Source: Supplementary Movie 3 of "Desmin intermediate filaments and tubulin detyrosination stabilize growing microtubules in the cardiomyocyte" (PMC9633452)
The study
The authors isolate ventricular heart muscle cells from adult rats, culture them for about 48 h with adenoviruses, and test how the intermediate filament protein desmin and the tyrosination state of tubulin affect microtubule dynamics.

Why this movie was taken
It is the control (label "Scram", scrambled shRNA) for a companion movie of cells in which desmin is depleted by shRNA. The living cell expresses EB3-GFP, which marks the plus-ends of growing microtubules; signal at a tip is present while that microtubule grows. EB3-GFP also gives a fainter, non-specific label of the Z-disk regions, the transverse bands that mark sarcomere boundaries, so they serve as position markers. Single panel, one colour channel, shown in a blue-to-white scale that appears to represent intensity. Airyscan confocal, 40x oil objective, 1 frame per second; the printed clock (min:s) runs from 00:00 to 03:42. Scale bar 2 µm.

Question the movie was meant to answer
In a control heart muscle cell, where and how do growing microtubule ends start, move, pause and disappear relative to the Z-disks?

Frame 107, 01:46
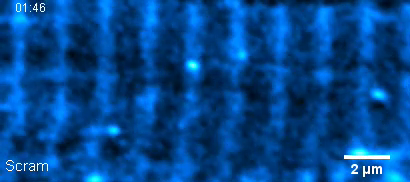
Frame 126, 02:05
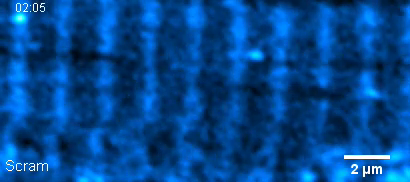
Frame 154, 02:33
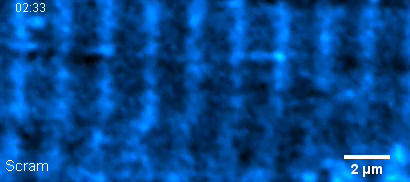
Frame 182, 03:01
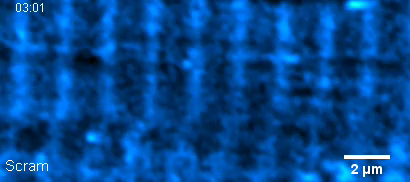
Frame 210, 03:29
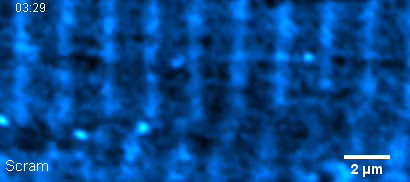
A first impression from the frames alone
Possible shrink-back to a Z-disk, rescue there, and repeated growth along the same track. Seen: the mid-field end leaves the fifth Z-disk by about 01:52, halts near mid-sarcomere and loses EB3 by 02:05. EB3 then flashes at 02:16-02:22 at nearly the same height on the fifth Z-disk, next to a faint lattice line on the far side, and returns there by 02:47. An end then creeps in the original direction along nearly the same line and stalls around mid-sarcomere from about 03:20. The notes treat these as separate ends. Inference: one microtubule may have shrunk back about 1 µm to the Z-disk, failed one rescue, succeeded in a second, and retraced its path. The Z-disk would then be a backstop that limits how much lattice is lost, which is more than a place where growth pauses. A second microtubule in the same lane could look identical, because EB3 does not show shrinkage.

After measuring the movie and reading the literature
Microtubule end may shrink to Z-disk, regrow
In one event in one control heart cell, a growing microtubule end lost its growth label between two Z-disks, and label then reappeared twice at about the Z-disk behind it and crept forward along nearly the same line, as expected from the shrink-back and rescue that the source paper already reports, although shrinkage itself cannot be seen here.

The deciding test is missing: one EB3 channel cannot show shrinkage or prove that later growth is the same microtubule. What follows is one event in one control cell.

The events the first reader described are in the pixels. After drift correction, the end sits on the fifth Z-disk at f108, grows 0.87 µm into the next sarcomere by f120, stalls and loses its label by about f129. A spot appears near the fifth Z-disk in about f135-145, about 0.25-0.3 µm to the side the end came from. Label returns at f165-168 and creeps through the same sarcomere four times more slowly, still moving at the end.

The order fits catastrophe, shrink-back, a failed rescue and a successful one. Faint signal on the first track is back at baseline by f134, just as the flash starts, no lattice is then detectable there until the second run, and the paths differ by about 0.1 µm. Several measurements go against certainty. The lattice label fades behind living comets too. No shrinking edge is resolved, and no lattice is found behind the second run on the original line. The second run is oblique, with a faint parallel line nearby. A flash this bright occurs in 127 of 2967 comparable boxes, roughly a 20% chance over the gap, and only 1 of 4 off-Z losses that I sorted in this movie is followed by regrowth from the Z-disk behind. I give the same-microtubule reading 0.5 and a second microtubule 0.38.

Sawtooth regrowth along one track appears by eye in 2 of 4 other EB3 movies, Movie 1 and E331Q, some of it between Z lines; I saw none in Movie 2 or the desmin-depleted movie, without counting.

The biological idea is the paper's own. It says that an end failing before a Z-disk tends to shrink to the previous one and be rescued there, draws it in Fig. 1b, counts it in Fig. 1c and shows fewer on-Z rescues after desmin loss in Fig. 2f. Its discussion links this to vimentin promoting rescue in vitro (PMC8213705). What remains is a possible failed first rescue and slow regrowth, from a single event of uncertain identity. The Z-disk as a cause is untested here. The observation is confirmed; the interpretation is plausible, unproven, and adds little to the source paper.

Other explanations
1. A second microtubule in the same lane, about 0.38. For: second run 4x slower, starts 2-3 px lower and slopes upward; a faint parallel line at y 55-57 in both sarcomeres in f132-175; an oblique streak ahead of the second comet; flashes of this brightness are not rare. Against: right place, right order, 0.1 µm offset; the parallel line is 0.3-0.4 µm above and barely exceeds a quiet sarcomere (43-63 versus 30-42).
2. EB3 loss without shrinkage, later signals from other ends, about 0.1. For: lattice label is near the detection limit. Against: the residual signal does go to baseline.
3. Focus, noise or scaling artefact, about 0.02. Against: Z-disks stay visible and a neighbouring comet stays bright throughout.

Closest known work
PMC9633452 (source, opened) is nearest: same claim, counted in 19 control cells and tested by desmin depletion; differs only in not showing this event or describing a failed first rescue in the passages read. PMC8213705 (opened at passages on rescue): vimentin filaments lower catastrophe and raise rescue of purified microtubules; no cell, no Z-disk. PMC3260198 (abstract only): GTP-analogue islands induce rescue in vitro, a possible cause of repeated rescue at one place. The earlier cardiomyocyte study cited as [13] was not found and not read. Left as new: at most one possible failed rescue followed by slow regrowth.

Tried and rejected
Oblique-line lattice scan for the second comet's parent lattice: not decisive, since a quiet sarcomere gave 22-42. Flank-subtracted kymograph: no resolvable shrinking edge. Automatic Z marks in other movies were imperfect, so no on/off-Z counts there. Automatic tracking with a flash null: recovered both runs and the flash as tracks 31, 53, 59, but the null was 4.3% per box, so the flash alone is weak evidence. The tracker also picks up static spots, so off-Z losses were sorted by hand. Drift and repeated frames checked.

